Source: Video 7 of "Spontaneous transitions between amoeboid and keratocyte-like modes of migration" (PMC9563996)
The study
The authors film single Dictyostelium discoideum cells moving on glass and relate cell shape and cortical actin to the way the cell migrates. Two modes are considered: amoeboid (irregular, pseudopod-based) and fan-shaped (keratocyte-like, with a broad front). The cells are of the non-axenic DdB strain with the axeB gene knocked out, so they lack the RasGAP NF1 and have raised Ras activity. They were starved in buffer for some hours before imaging, without drug treatment.

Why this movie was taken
It is one of several single-cell recordings used to follow cell outline, cell area and the actin-rich area over time. Single panel, one cell. Green is Lifeact-GFP, a marker for filamentous actin (F-actin); brighter means more F-actin. Laser scanning confocal microscope, 63x or 40x oil objective. One frame every 4 s, 91 frames, 360 s in total; the printed clock runs from 00:00 to 06:00 and appears to be min:s although labelled "s". Scale bar 10 µm.

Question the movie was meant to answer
How do the F-actin distribution, the shape and the movement of this cell behave over time, and how do they relate to each other?

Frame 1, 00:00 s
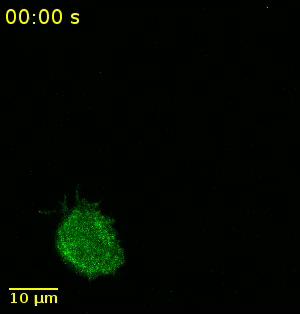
A Dictyostelium cell crawls by turning over its actin cortex: Ras and PI3K signalling promote Arp2/3-driven branched polymerisation that pushes the membrane out, while myosin II contracts the flanks and rear. Ras activity is normally confined to small patches, giving short-lived pseudopods and amoeboid movement. This cell lacks the RasGAP NF1; such cells form abundant basal PIP3 patches that their parent strain lacks (PMC5154761), and waves that extend across most of the cell can drive a broad, fan-shaped mode. The recording asks how Lifeact-reported F-actin, cell outline and displacement go together, and whether the cell keeps one mode.

At present F-actin fills about three quarters of a large, compact oval footprint of roughly 180 µm², with only modest enrichment along two opposite flanks. This probably reflects an actin wave already covering most of the underside: in other recordings of this strain, such large, evenly filled footprints accompany extended waves and fan-shaped migration, whereas amoeboid phases show smaller, dim bodies with bright edge patches. One long side bears a ragged fringe of short spikes, and thin processes a few µm long project from one end; they could be filopodia or retraction fibres, and the strand lying apart from the body favours the latter for at least some. A single frame cannot reveal direction, so polarity remains open.

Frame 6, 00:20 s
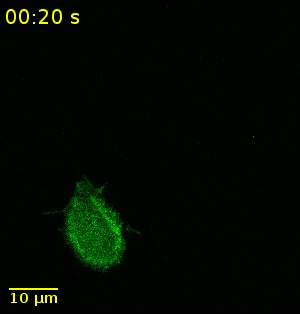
The cell moves as one F-actin-filled body while two small protrusions break out on its leading side, only one of which survives. The body centre travels almost 3 µm in 20 s, about 8 µm/min, and F-actin still fills roughly three quarters of the footprint, so the wave-filled body, rather than either small protrusion, probably carries the movement. A side protrusion grows from the spiky flank between about 8 and 16 s, then collapses to a thin strand by 20 s. A second pushes out of the narrow end at about 12 s, advancing roughly 2 µm in 4 s before slowing, and now carries two filopodium-like spikes. The opposite end and one flank withdraw about 2 µm, so the body narrows and lengthens, giving a provisional direction.

The surviving tip is dimmer in Lifeact than the arc at its base at 12 s. That fits a loosely filled pseudopod, or possibly a bleb leaving its old cortex behind. F-actin instead consolidates into a band along the flank where the side protrusion failed, so bright F-actin does not simply mark advance; the band may be contractile cortex or the edge of a wave. The strand beside the withdrawing flank stays in place, supporting a retraction fibre.

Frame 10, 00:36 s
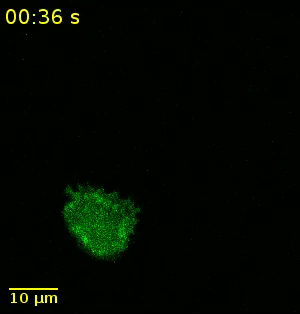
The cell replaces its narrow exploratory tip with a much broader active margin on its leading side, as if protrusive activity has spread sideways. The tip thins to a spike by 24 s and gives way to low, ragged protrusions. Both shoulders then bulge outward at 28–32 s, and the dim gap between them fills in by 36 s. This end now spans about 15 µm, while the opposite end withdraws about 2 µm, leaving a blunt wedge. The extreme tip gains no ground, yet the body centre keeps its course and pace, moving about 2 µm in 16 s, so the cell travels while it widens. The earlier "surviving" pseudopod did not last as a separate structure.

The flank F-actin band breaks up by 28 s. At 32–36 s Lifeact is brightest in patches on both sides of the tapering rear, while the new margin stays patchy. Those patches could be contractile cortex narrowing the rear, though myosin is not labelled. F-actin still fills most of the footprint, and a broad leading margin with a narrower rear resembles an irregular fan. Ras activity spreading easily without NF1 would produce this, but several merging pseudopods would widen the margin in a similar way.

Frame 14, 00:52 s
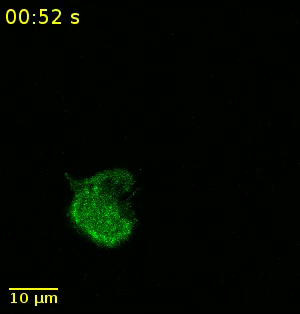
The cell sheds its ragged leading fringe and starts a new, more localised protrusion on the same side. From 36 to 44 s the edge withdraws into a compact oval, leaving dim spikes and fringes outside it, while F-actin brightens across the body and sharpens into a nearly continuous cortical rim. This suggests that the F-actin-filled area tightens, by brief contraction or cortical reassembly. The body centre nevertheless moves about 3 µm forward in 16 s, so this is a ragged front reshaping rather than a loss of direction.

From about 48 s a dim lobe emerges beyond this rim, and by 52 s it is a curved arm reaching 4–5 µm past the former edge there. The opposite end draws in about 2 µm. F-actin remains strongest along the rear and one flank, again separating cortical brightness from advance. Similar dim protrusions grow and decay at the leading edge of fan-shaped cells of this strain, so the arm does not by itself mean amoeboid movement.

The arm curls around a dim hollow, open on one side. It could be a bending pseudopod, or the rim of a macropinocytic cup, which loss of NF1 is known to enlarge (PMC4374526); no closure is visible, and membrane above this focal plane would be missed.

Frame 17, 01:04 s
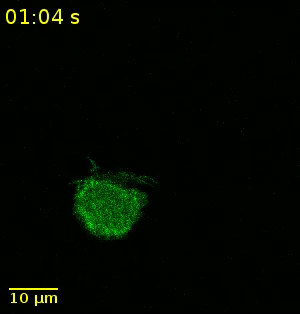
The cell abandons this protrusion too and rounds up, repeating its retreat of about 20 s earlier while its F-actin-filled body stays intact. By 00:56 the curved arm has split into two dim lobes and the notch beside it has filled in. By 01:00 the body is nearly round, with F-actin again in an almost continuous cortical rim, probably reflecting cortical reassembly and contraction. I see no enclosed vesicle, so nothing here supports a completed macropinocytic cup; a failed cup or bending pseudopod remains possible.

The collapsed arm leaves faint strands. One spike keeps its position as the body withdraws, fitting a retraction fibre, but a thin flap's tip still moves outward slightly, so it may be a remaining ruffle or filopodium.

By 01:04 a blunt bulge has advanced about 1.5 µm from the flank next to the former notch, no richer in Lifeact than neighbouring cortex. The far end has withdrawn about 1.5 µm, and the body centre adds little more than 1 µm, its slowest stretch so far. Even so it has moved about 8 µm from its starting point along a nearly straight line, with the small protrusions almost all on the leading half: polarity outlasts each protrusion.

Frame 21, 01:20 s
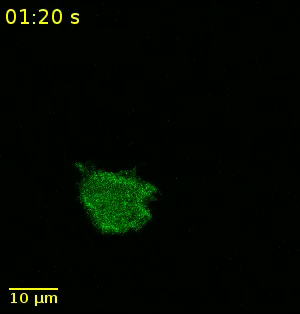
The cell keeps its course while small protrusions come and go along its leading side. At 01:08 the blunt bulge runs out as a dim lobe about 2–3 µm beyond a Lifeact-bright arc at its base, which again suits a bleb leaving its old cortex or a loosely filled pseudopod. By 01:12 it has narrowed to an arm with an F-actin-rich tip, and by 01:16 only a small spot and faint strands remain outside the body. A second protrusion on the far shoulder peaks around 01:12, then thins to a stub.

By 01:20 two lobes have advanced roughly 1.5–2 µm in 4 s on the flank of the failed arm, this time filled with F-actin out to their edges. A local patch at 01:16 preceded the lower one, suggesting polymerisation-driven growth. The notch between the lobes could be a cup or simply two pseudopods. The opposite flank and rounded end have withdrawn about 1 µm.

The body has now travelled about 10 µm at roughly 8 µm/min in an almost straight line, with a nearly constant footprint of about 185 µm² three quarters filled with F-actin. That steadiness fits movement carried by a persistent, cell-wide actin wave with a ragged front better than a search by separate pseudopods.

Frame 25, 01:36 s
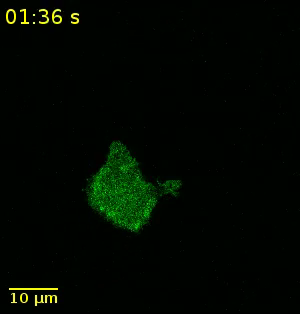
The cell moves its main protrusion to a new site on the leading side without changing course. An F-actin patch lies under the edge between the old spikes at 01:24. By 01:28 a small dome with a dense Lifeact patch at its base has risen there, and it grows into a blunt pseudopod about 6 µm beyond the 01:20 edge, fastest (about 2.5 µm) from 01:28 to 01:32. Several frames of continued growth favour actin-driven extension over a single bleb, though the lobe is no brighter than the body, so polymerisation may be concentrated at its start.

The earlier upper side lobe keeps reaching outward, but its neck thins to faint strands, probably leaving it poorly coupled to the body. The lower lobe merges into the flank and the notch fills without a visible vesicle, favouring two pseudopods over a cup.

The body tapers away from the new pseudopod, with F-actin enriched along the flanks and pointed rear, perhaps contractile cortex. The rear tip itself has hardly advanced, but the trailing flanks withdraw about 2 µm and the body centre moves nearly 3 µm along its previous direction. F-actin still fills about three quarters of the footprint, which has grown slightly to about 200 µm².

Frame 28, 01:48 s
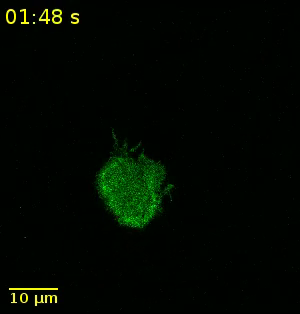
The cell gives up its latest pseudopod within about 8 s and turns its protrusion toward the neighbouring shoulder, still on the leading side. At 01:40 the lobe frays into spikes while a dense Lifeact patch and small bulge appear at its base, on the side facing the old side arm. By 01:44 the lobe's body has withdrawn and the cell is a compact oval. One spike reached beyond the former tip, so it probably grew as a filopodium; the others could be retraction fibres.

The shoulder lobe then advances about 2 µm from 01:44 to 01:48, filling the former concavity. As the F-actin patch came first, polymerisation probably started this shift, although F-actin is now strongest just inside the lobe's edge.

The opposite flank, with an F-actin-rich rim, has withdrawn about 2 µm and the rear tip about 1 µm, and the body centre moves 1.5 µm in 12 s, its usual pace. The old side arm shrinks to strands, and a small bulge near the rear appears and disappears within 8 s. Movement is now nearly perpendicular to the oval's long axis, as in fan-shaped cells, and F-actin still fills most of the underside.

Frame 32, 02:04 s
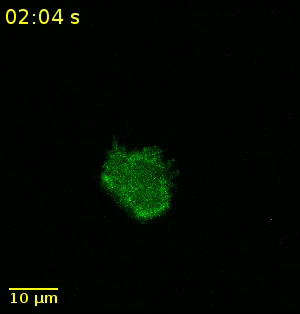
The cell drops the shoulder pseudopod and restarts protrusion at the neighbouring spiky end, while the whole body keeps moving forward. The shoulder lobe advances about 1.5 µm more by 01:52 and takes in the old side arm. It frays into two knobs at 01:56, and by 02:00 its body has withdrawn, leaving strands and a small patch, so it lived only about as long as earlier pseudopods.

Meanwhile F-actin gathers into a crescent around the rear by 02:00, as the rear tip advances about 1.5 µm and the adjoining flank withdraws about 2 µm. Actomyosin contraction probably contributes, but one end of this crescent also bulges outward by over 1 µm at 02:00, so rear F-actin is not purely contractile.

At 02:04 a dim lobe has risen about 2 µm in 4 s beyond a modestly brighter arc, either a bleb or a fresh pseudopod. Beside it, the body extends along the base of the long, stationary spike. The body centre gains about 2 µm in these 16 s, bringing its nearly straight path to about 16 µm, although no single pseudopod lasted. The F-actin-filled body, with its brighter trailing edge, therefore holds polarity better than its protrusions do.

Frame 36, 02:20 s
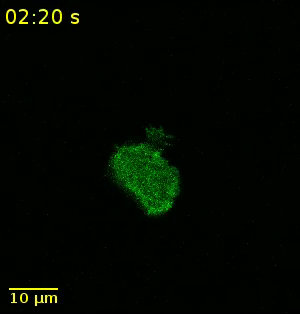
The cell pushes out one more short-lived pseudopod while its body translocates sideways, away from the flank with the strongest F-actin. The lobe advances about 2 µm per 4 s until 02:12, slows, and stalls after 02:16. Roughly 12 s of growth, a ragged edge and an F-actin-containing tip favour a pseudopod over a single bleb. Its neck empties from 02:16, leaving by 02:20 a dim, spiky remnant, probably still tethered by thin membrane or stuck to the glass, with a dense Lifeact patch at its base. The old long spike shortened to a stub by 02:08.

On the flank opposite the old side strands, F-actin condenses into patches at 02:08–02:12, then fades as that edge withdraws 2–3 µm and becomes slightly concave. This timing suits transient actomyosin contraction, though myosin is unseen. The other flank, edged by F-actin at 02:16, bulges outward 1–2 µm, and the rear tip swings the same way by about 2 µm.

Moving broadside, with a convex leading flank, a concave trailing one and F-actin across most of the underside, the cell resembles a fan, a mode defined in related cells by migration perpendicular to the long axis (PMC8666840). It lacks only a strong, continuous front band.

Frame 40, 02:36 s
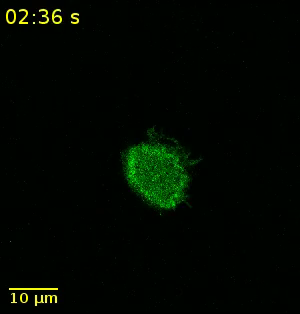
The cell keeps translocating broadside, veering by about 40° toward its advancing flank at an unchanged 8 µm/min, while rounding into a shorter oval. The trailing flank withdraws about 3 µm, nearly all by 02:32, and the opposite flank advances 2–3 µm; the rear tip draws in about 1 µm, mostly between 02:28 and 02:32. Lifeact builds along the trailing flank from 02:24 to 02:32, within a near-continuous cortical rim, yet stays bright once withdrawal stalls. Actomyosin contraction probably contributes, but cortex compacted by retreat would look similar.

The old pseudopod remnant stays put and dwindles, suggesting adhesion to the glass. From it a thin strand arcs to the advancing shoulder, framing a dim gap at 02:28 that later partly fills with faint material. This could be a ruffle or cup rim; I see no enclosed vesicle.

Two spikes reach beyond any previous edge on the advancing side, so they are probably filopodia rather than retraction fibres. The footprint holds at about 184 µm², some 70% of it rich in F-actin. Constant area, persistent motion across the long axis and a filled underside fit wave-driven, fan-like migration, although the front is no brighter than the rear.

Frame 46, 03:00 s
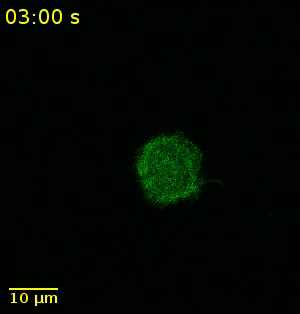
The cell keeps translocating in the same direction for another 24 s, now by merging several small protrusions into the body rather than abandoning each one. The trailing flank withdraws about 2.5 µm at a fairly even pace, and the opposite flank gains a similar distance. The dim gap beside the old pseudopod remnant is taken over by a lobe at 02:44, and the remnant is gone by 02:52. A spike widens into a flap, which the body absorbs by 03:00. A small F-actin-enriched lobe at 02:48 likewise fills in, leaving a nearly round cell.

A thin process lengthens about 2 µm per 4 s until 02:48, then its tip stays put as the body approaches. That suits a filopodium that has stuck to the glass.

The trailing F-actin band weakens after 02:44, yet withdrawal continues, so retreat does not require a bright band. Lifeact dims by roughly a fifth throughout the cell as its outline blurs, so a focus shift probably contributes, though a weakening wave is possible. F-actin still covers over 70% of the footprint. The body has now moved 22 µm in three minutes along a gently curving path, with almost all protrusions on its leading half: wave-filled, fan-like migration with a ragged front.

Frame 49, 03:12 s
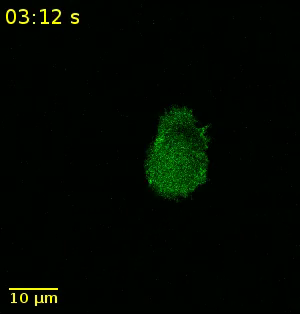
The cell turns: a new pseudopod pushes out roughly at right angles to the previous sideways shift, elongating the body to about 20 µm and doubling the speed of the body centre to about 16 µm/min. It begins as a broad bulge by 03:04, then its advance speeds up from about 1.5 to 2 µm or more per 4 s. It narrows into one lobe, while the neighbouring shoulder is left as a spiky, F-actin-containing remnant. Protrusive activity may therefore be focusing at one site, or two joined protrusions may be separating.

Lifeact reaches the lobe's edge, but a dim hollow separates lobe and shoulder from the broad F-actin-filled area, which stays with the old body. The pseudopod is thus outrunning the putative ventral wave instead of being absorbed by it. Twelve seconds of growth argues against a single bleb; a cup or ruffle remains possible, though no vesicle has formed.

The opposite end follows by only about 1–1.5 µm. On the old trailing flank, an F-actin spot stays almost fixed as the nearby edge withdraws, perhaps marking adhesion. The stuck process disappears before the body reaches its tip, so it probably retracted or left focus. About 70% of the footprint remains rich in F-actin, so the wave persists, but the broadside motion has given way to elongation.

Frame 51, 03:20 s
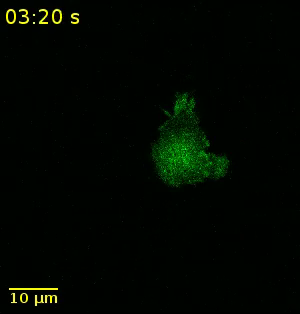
The cell's broad F-actin field begins to retreat from its margins while protrusion splits between two sites. The F-actin-rich part of the main body shrinks by about a third in 8 s, leaving a dim belt below the leading pseudopod and a brightest patch at the centre of the old body; it now covers just over half of the footprint instead of about 70%. The spikes stay sharp, which argues against a focus change. A ventral wave that is losing ground would look like this.

The leading pseudopod still gains about 2.5–3 µm in 8 s, but it narrows from roughly 7 to 4 µm and ends in a forked, F-actin-containing tip beyond a dim base. A spike beside it stands still as the lobe narrows away, fitting a retraction fibre.

Near the rear, on the flank bearing the spiky shoulder remnant, a second protrusion rises by 03:16 and reaches about 4 µm beyond the old edge by 03:20, accelerating. An F-actin patch marked this site at 03:12 and a brighter base at 03:16; with Lifeact filling the lobe, actin-driven growth seems likelier than a bleb.

The rear advances about 2.5 µm and the opposite flank withdraws about 1.5 µm without a strong F-actin band. Competing, widely separated pseudopods mark a drift toward amoeboid behaviour.

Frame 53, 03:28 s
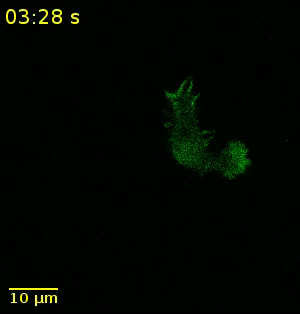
The cell's ventral F-actin field collapses, and with it the compact shape: this looks like a wave breaking down. The F-actin-rich patch in the main body shrinks from about 90 to 20 µm² in 8 s, so that F-actin-rich area falls from just over half to about a quarter of the footprint, and the outline begins to lose area. Spikes remain sharp and the side lobe stays bright while the body dims, so focus or bleaching cannot explain the loss; F-actin is disassembling, or partly shifting into the lobe.

The side lobe advances a steady 2 µm or so per 4 s and widens from about 5 to 8 µm, and by 03:28 F-actin is concentrated in a crescent along its outer edge. Together with 16 s of growth this points to Arp2/3-type polymerisation rather than a bleb. The crescent may be a surviving fragment of wave activity or a fresh local front; the lobe is joined to the body by a narrow, dim neck.

The older pseudopod's blunt end stalls. Two spikes grow about 3 µm ahead of it, probably as filopodia, and another turns sideways, while its shaft thins. The flank opposite the side lobe withdraws about 4 µm and the rear about 2 µm, mostly by 03:24, again without a strong F-actin band. With protrusion confined to two rival ends, the cell is becoming amoeboid.

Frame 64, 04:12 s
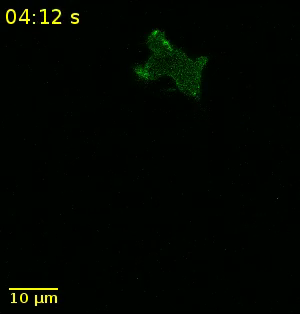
The cell completes its switch to amoeboid movement: the body's broad F-actin field is gone by 03:32, and the older pseudopod wins the tug-of-war, carrying the cell about 16 µm in 44 s. That is some 22 µm/min, about three times its earlier cruising speed. The F-actin-rich fraction falls to about 10% of the footprint, which shrinks from about 170 to 115 µm². The side lobe's F-actin crescent is gone by 03:36, when the lobe is a small knob on a thin arm. At 03:44 the cell is dumbbell-like, with a neck only 1–2 µm wide, and two Lifeact-bright patches cap the older end, which advances about 3 µm from 03:36. Patches this bright show that the dim body reflects lost F-actin, not bleaching.

Between 03:44 and 03:52 the losing arm collapses to a spiky remnant while the winning half broadens, probably as cytoplasm drains forward through rear contraction. At 03:56 the remnant is a dense F-actin knot trailing likely retraction fibres; it fades by 04:04 as the rear closes up.

The front then splits into diverging, F-actin-enriched lobes, with a third pointed corner behind. Polymerisation now marks several small front sites around a dim body, and the cell moves along its long axis: the amoeboid pattern.

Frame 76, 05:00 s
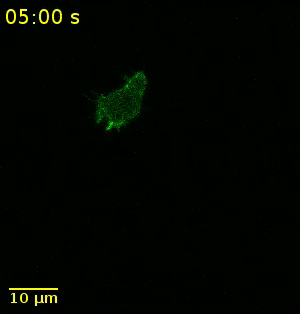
The cell splits its front and turns by letting one lobe win, then hauls the rest of the body after it, travelling about 13 µm in 48 s. Lifeact lines the outer edge and ragged tip of the winning lobe by 04:20. The competing lobe stays broad but dim until 04:28, then is absorbed into the new rear by 04:36, so a former front becomes part of the tail. This resembles the earlier tug-of-war.

F-actin caps the narrowing rear at 04:36–04:44, and that end then retracts over 4 µm by 04:52. Actomyosin contraction is likely, though remnant actin from the absorbed lobe could contribute. An F-actin-dense flap juts from the front at 04:48 and is lost within 4 s.

At 04:52 the cell is a teardrop with a smooth, rounded front about 9 µm wide. This is only superficially fan-like: the body is dim, the footprint of about 86 µm² is less than half that of the wave-filled cell, and motion follows the long axis. By 05:00 translocation slows and the front breaks into two short lobes around a notch, one with a dense F-actin patch: probably renewed local polymerisation, possibly a cup rim. It remains amoeboid, now with steadier polarity.

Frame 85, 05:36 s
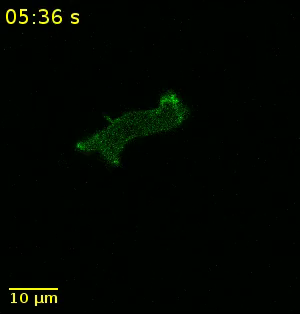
The cell loses the steadier polarity I described at 05:00 and is stretched between two opposing protrusive ends. By 05:04 the notch fills without a visible vesicle, favouring two lobes over a cup, while F-actin lines the old front and ends in a patch at one corner. By 05:12 protrusions radiate from several sites, including a spike on the flank. This spike's site broadens into a lobe by 05:20, and dense Lifeact at its tip persists as it gains about 2 µm from 05:24 to 05:28, suggesting local polymerisation drives it.

The old front splits into two prongs. One has a bright tip at 05:28 but has shortened by about 3 µm at 05:36, as that patch fades, so an F-actin-rich tip does not guarantee continued growth. The former rear flattens into the flank, leaving the cell about 24 µm long. Its footprint appears larger, probably from spreading. The side lobe seems to be winning, but its end is itself splitting: still amoeboid.

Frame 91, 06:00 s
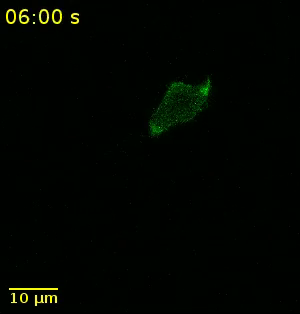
The cell settles its opposing-ends contest: the side lobe becomes the front, and the old front collapses into the tail. One losing prong shrinks to a stub by 05:40. The tail draws in only about 2–3 µm by 05:44, snaps forward about 9 µm by 05:52, and slows to under 2 µm per frame. A dense F-actin knot appears there at 05:48, peaks at 05:52 and fades by 06:00, trailing faint likely retraction fibres. Actomyosin contraction and adhesion release probably drive the recoil, but because the knot peaks as recoil slows, compacted cortex may contribute.

At the winning end, two F-actin patches at 05:44 merge into a nearly continuous arc at 05:48–05:52, a brief actin-rich front. It breaks into spiky patches by 05:56 and one bright corner by 06:00, while the front has advanced only about 4 µm since 05:44. The arc never spreads under the body, which stays dim, so this is an edge-confined front, not a returning ventral wave. The cell shortens to about 16 µm and its footprint falls to about 95 µm², half the starting value. The cell thus began large, F-actin-filled and steadily moving broadside, and ends small, dim-bodied and amoeboid, travelling along its long axis.

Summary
The cell switches mode: a large, F-actin-filled cell moving steadily becomes a smaller, dim-bodied amoeboid cell when its ventral F-actin field, probably an actin wave, breaks down at about 03:16–03:32. Without NF1, Ras activity should spread and persist more easily, but Ras is not imaged here.

Until about 03:12 F-actin filled roughly 70% of a nearly constant footprint of about 190 µm². The body moved 22 µm in the first three minutes, at about 7 µm/min on a nearly straight, gently curving path, often at a large angle to its long axis. Pseudopods lasting 8–20 s came and went, almost all on the leading half. From 03:04 one pseudopod outran the F-actin field, a second followed at 03:16, and the field shrank inward and vanished within about 16 s. The cell was dumbbell-shaped at 03:44 before one end collapsed. It then moved along its long axis in faster runs of about 16, 13, 6 and 10 µm with sharp turns, ending only about 8 µm from its 03:28 position. Net displacement over six minutes was about 33 µm.

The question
F-actin, shape and movement change together. The F-actin-rich fraction drops from about 0.7 to 0.1–0.3, and area falls from about 190 to 120 µm² on average (85–150), no longer constant. Sharp spikes and later bright patches make focus or bleaching an unlikely cause. Slow, persistent, broadside, fan-like motion, with a ragged rather than textbook front, gives way to fast, turning amoeboid motion. Local brightness alone does not predict direction: in the first phase the trailing edge is usually brighter than the front, dim lobes advance, and bright F-actin also marks the recoiling tail (05:52). One cell cannot establish general correlations.

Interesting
First, a pseudopod outrunning the F-actin field (03:08–03:12) precedes its collapse. Earlier pseudopods failed or were absorbed without harm. The escaping pseudopod may stretch the wave or drain it of activators, or an already weakening wave may have let it escape. Sure of the order, unsure of the cause. Image a Ras or PIP3 reporter with Lifeact by TIRF in many breakdowns, and try inducing a pseudopod locally.

Second, polarity in the wave-filled phase outlasts every pseudopod. The wave may hold direction, or a memory known in amoeboid cells, about 20 s for pseudopod position and about 2 min for the polarity axis (PMC7877599), may do so. Moderately sure of the pattern. Compare persistence in myosin-null cells and cells without waves.

Third, losing ends collapse into dense F-actin knots (03:56, 05:48–05:52). A failed front may convert into contractile tail, but the late knot peaks as recoil slows, so compacted cortex is possible. Sure of the knots, unsure of their role. Image myosin II alongside Lifeact, and test blebbistatin.

